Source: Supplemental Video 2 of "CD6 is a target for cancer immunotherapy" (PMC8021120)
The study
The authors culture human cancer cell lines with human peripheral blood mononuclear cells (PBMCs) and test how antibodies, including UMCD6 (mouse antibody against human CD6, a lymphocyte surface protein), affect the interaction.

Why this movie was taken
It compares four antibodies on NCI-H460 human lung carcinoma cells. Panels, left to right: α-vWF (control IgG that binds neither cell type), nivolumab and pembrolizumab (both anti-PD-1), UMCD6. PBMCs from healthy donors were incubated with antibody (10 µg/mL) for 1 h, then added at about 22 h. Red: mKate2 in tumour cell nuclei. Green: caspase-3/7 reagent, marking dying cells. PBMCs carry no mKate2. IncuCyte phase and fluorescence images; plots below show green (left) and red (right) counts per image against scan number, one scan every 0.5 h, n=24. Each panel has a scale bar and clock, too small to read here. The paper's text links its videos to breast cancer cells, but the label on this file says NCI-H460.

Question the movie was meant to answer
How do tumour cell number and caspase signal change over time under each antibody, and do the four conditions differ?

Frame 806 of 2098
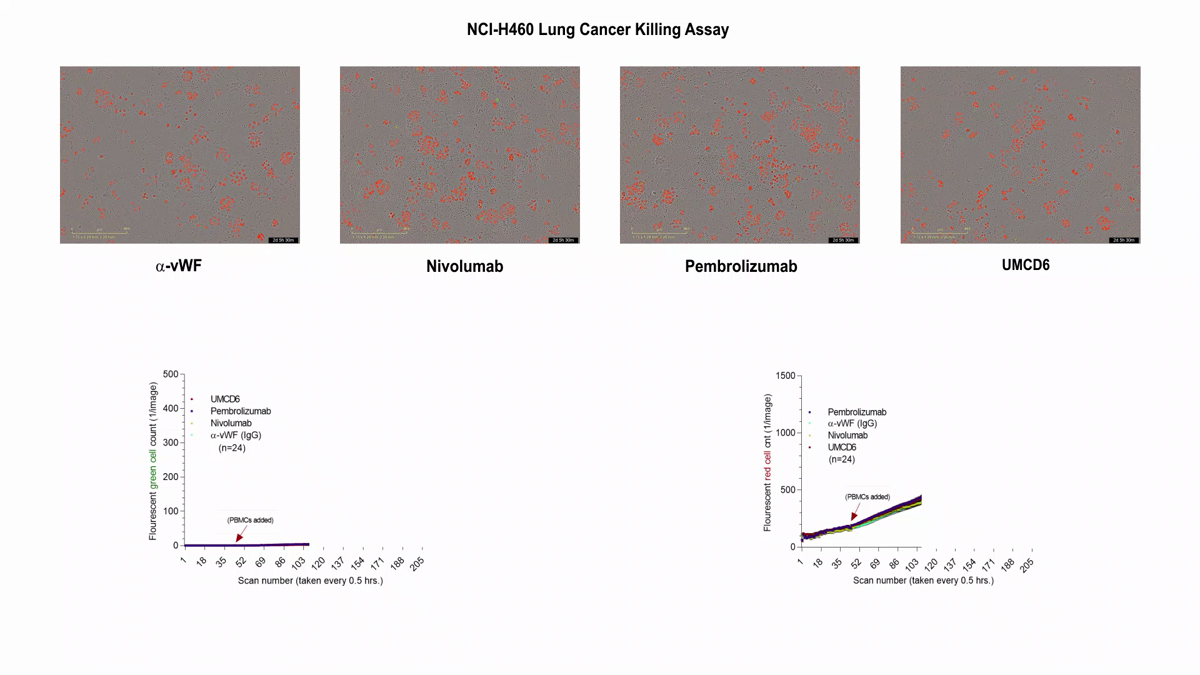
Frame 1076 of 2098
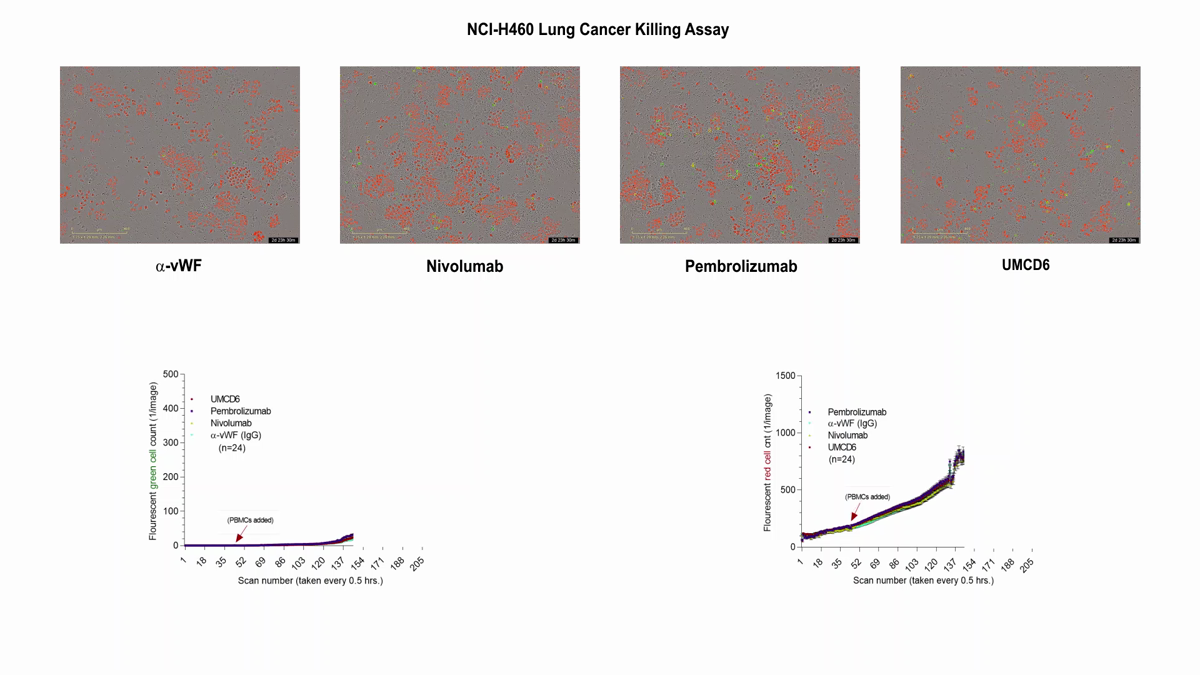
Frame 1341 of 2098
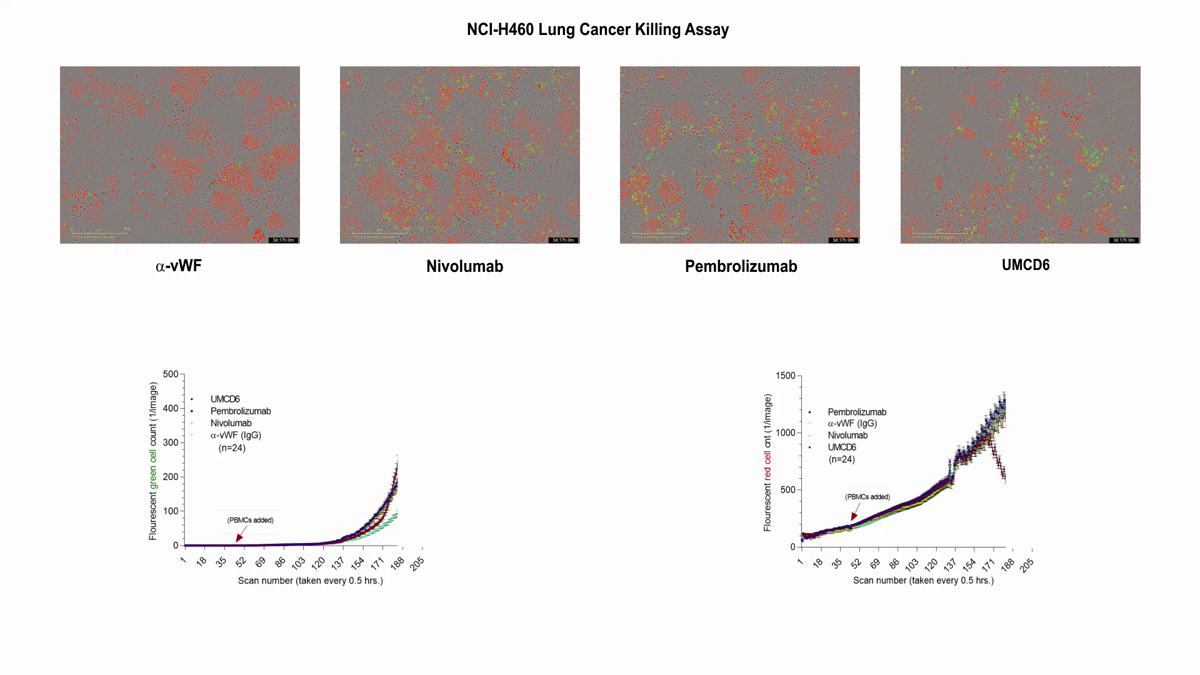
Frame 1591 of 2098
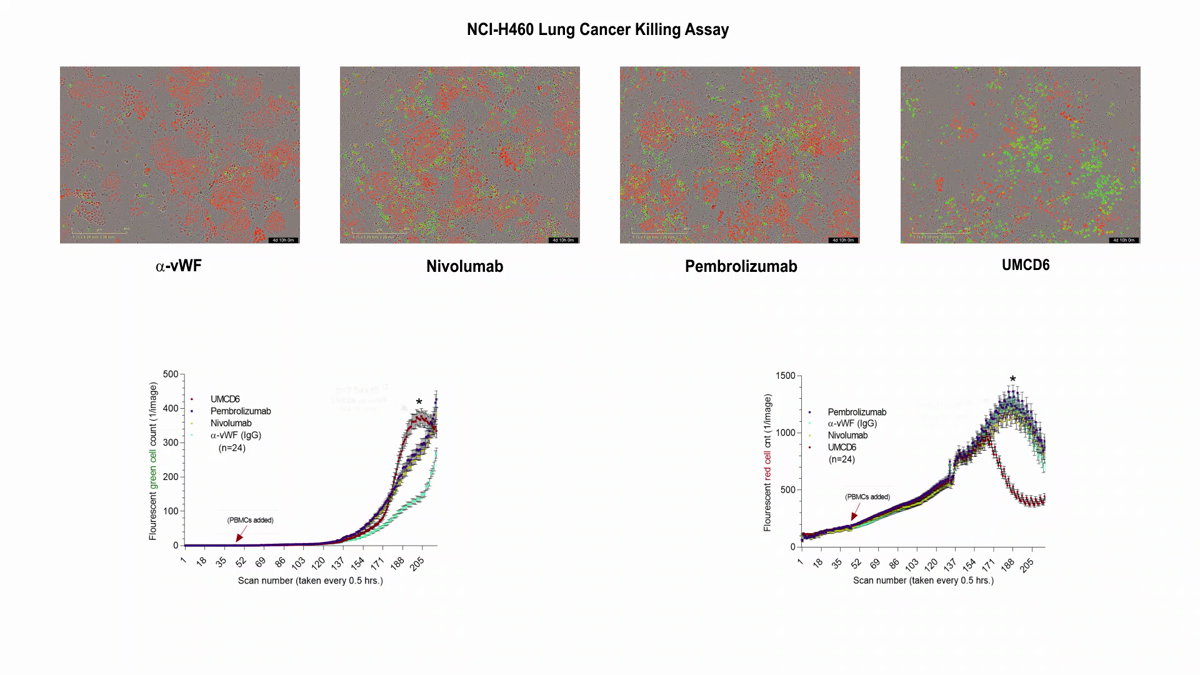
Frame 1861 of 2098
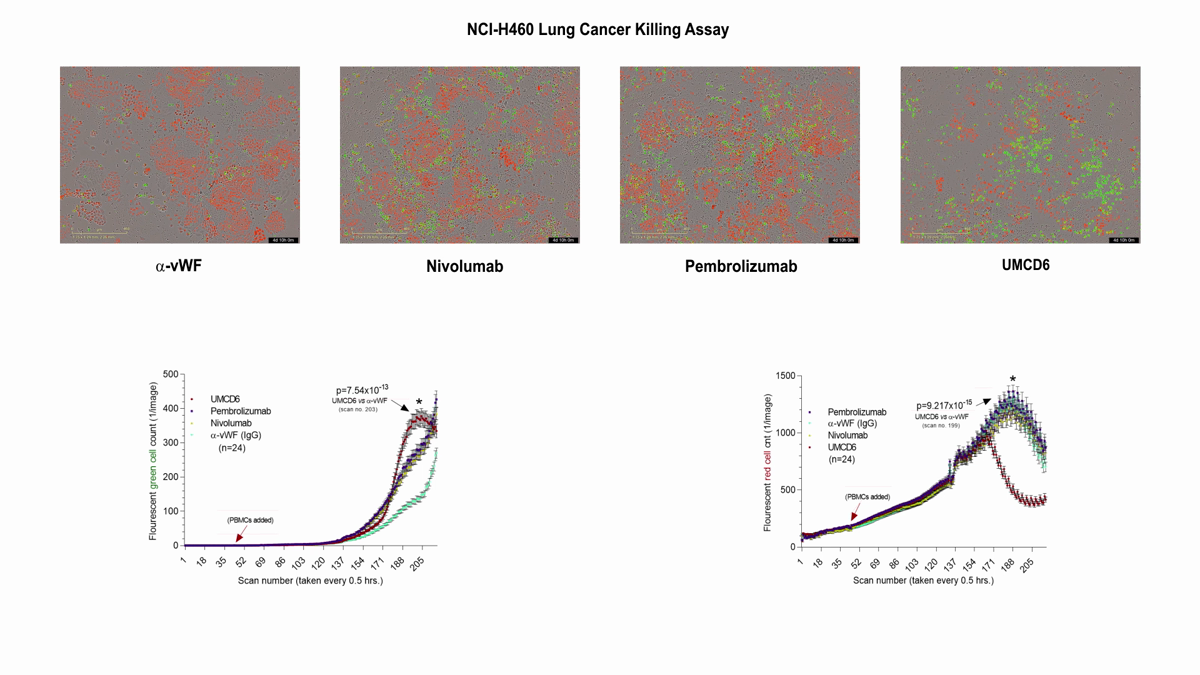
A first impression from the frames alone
UMCD6 tumour loss starts abruptly at near its maximum per-cell rate, then slows. The mean UMCD6 curve grows with the others until about 83 h, then turns down within a few scans. Approximate readings are 950 at 83.5 h, 680 at 87.5 h, 500 at 91.5 h and 420 at 95.5 h. The early net loss therefore halves the population in about 8-9 h, and the rate falls after 91 h. If effectors were slowly accumulating, growth should bend gradually before reversing. A sharp corner in a mean of 24 images with small error bars suggests that wells switch nearly together, about 61 h after PBMC addition. Inference: possible causes are a shared activation step (cytokine threshold, proliferated effectors becoming competent), replicates from one donor acting on one schedule, or an unreported handling event. The control and PD-1 curves show no matching corner at this time, which argues against a plate-wide event.

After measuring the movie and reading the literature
Average lung tumour count turns down abruptly
With immune cells treated with an anti-CD6 antibody, the averaged lung tumour cell count switches from growth to steady loss within about 2 to 4.5 hours, some 61 hours after the immune cells were added, but the one image field shown turns more gradually and the cause is untested.

What could not be tested comes first. No single-well traces exist here (0 of 24 seen), so synchrony between wells is inferred from a mean. The one test available, the single UMCD6 field shown, came out against it: red area is flat to about scan 172, falls fastest near 184, and fits a corner several times wider than the plot's. Loss there is patchy.

What is seen: tumour cells with UMCD6-treated PBMCs grow like the other three arms until 83 h, when the plotted mean turns. It rises at 0.024 per hour, corners at scan 166 and falls at 0.066 per hour; the change takes about 2-4.5 h. Loss is near its maximum from about 85 to 93 h and fades by about 100 h. The first reader was right in shape; halving takes 10.5-12 h rather than 8-9, because the plot reveal runs ahead of the image clock. The corner occurs in 1 of 1 NCI-H460 means and 0 of 2 other movies.

What may explain it: if the mean is a fair count, sharp wells scattered by about 1-2 h would give this width, and 3 h is generally too much. Simple accumulation of proliferating effectors would bend more slowly (inference). Timed effector maturation fits the paper's 48-72 h rise in NKG2D and perforin and a later report of UMCD6 caspase onset near 60 h. None of this shows cause.

More evidence against: the red corner precedes the caspase upturn by 3-4 h, with early red loss about four times green gain, so early loss may partly be nuclei dropping out of the count. All arms show an unreported count step at scans 131-140 that the fields lack. Control arms also decline late, and alpha-vWF caspase turns up abruptly near scan 202, so exhaustion stays open. Error bars do not swell at the corner, but are too blurred to decide.

Figure 3B plots the curve and Supplemental Figure S3 notes red loss from about 3 days; neither analyses sharpness. Delayed UMCD6 killing and threshold-like T cell killing are known. I judge the sharp turn of this mean real as plotted, its well-level meaning uncertain and its mechanism untested: a modest new case of a known delay.

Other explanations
1. Multi-hit or local-density threshold (additive cytotoxicity, T cell cooperation): about 22%. For: patchy spreading green foci; published multi-hit killing. Against: hits and effector density unmeasured; local thresholds alone should spread turning times.
2. Counting artefact, with nuclei dimming, merging in clumps or leaving focus making the corner sharper or earlier than the true loss: about 18% as the main cause of the sharpness. For: soft corner in the displayed field; red precedes caspase with about 4:1 excess loss; unreported step at scans 131-140. Against: only UMCD6 turns, field red area and intensity do fall, caspase rises strongly soon after.
3. Medium exhaustion or acidification, first in wells with most activated lymphocytes: about 13%. For: the other three arms peak near scan 188 and decline; alpha-vWF caspase turns up abruptly near scan 202 (136 at 201, 171 at 207, 256 at 216). Against: UMCD6 wells had no more tumour cells at the corner; some colonies survive and the count stabilises.
4. Unreported handling of the UMCD6 wells only at about 83 h: about 3%; no sign of it seen.
5. Gradual accumulation with simple saturation: about 2% for the mean as plotted.

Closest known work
NEAREST: PMC13511485 (opened, passages): UMCD6 + PBMC on SUM-159, caspase evident about 60 h after coculture. Same antibody, assay and delay. Left as new: the sharpness of the turn in an NCI-H460 mean and red count falling before caspase.
PMC8021120 (source, opened): plots the curve; kinetics not analysed.
PMC10821976 (opened, passages): UMCD6 activates NK cells and raises killing, including lung cancer organoids; no comparable kinetics found.
PMC12086168 (opened, passages): itolizumab raises PBMC killing of NCI-H460 at 120 h; same line, other anti-CD6 antibody, endpoint.
PMC8410835 (opened, passages): multi-hit additive cytotoxicity.
PMC9166723 (opened, passages): T cell cooperation on spheroids.
PMC5375173 (opened, passages): multistage killing gives a sigmoid dependence on CTL density.
PMC7386628 (abstract opening only): delayed-onset killing by multiple hits.
PMC6557861 (opened, passages): two-phase PBMC-hepatoma response; weak relevance.

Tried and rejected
- Plot readings timed by the image clock: rejected; the reveal is not in exact step, so the finished plot was used.
- Resolution as cause of the corner: rejected; the same hinge fit returns gradual bends in the MDA and LNCaP plots. LNCaP digitisation has an overlap error near scan 169, outside the fit window.
- Sawtooth as cause: rejected by period-4 terms and block resampling.
- Counting nuclei in the field by maxima or connected objects: unreliable at about 7 microns per pixel; area and intensity used.
- Tile timing in the UMCD6 field: red peaks at scans 147-177, green half-maxima mostly 176-191. This scatter speaks against within-field synchrony but tiles hold few cells.
- Pembrolizumab red hinge fit: failed through overlap, so no control-arm width.
- Error-bar growth as a synchrony test: uninformative.
- Claim in my first version that wells 'probably all turned within a few hours of one another': withdrawn as a finding, kept as a conditional inference.

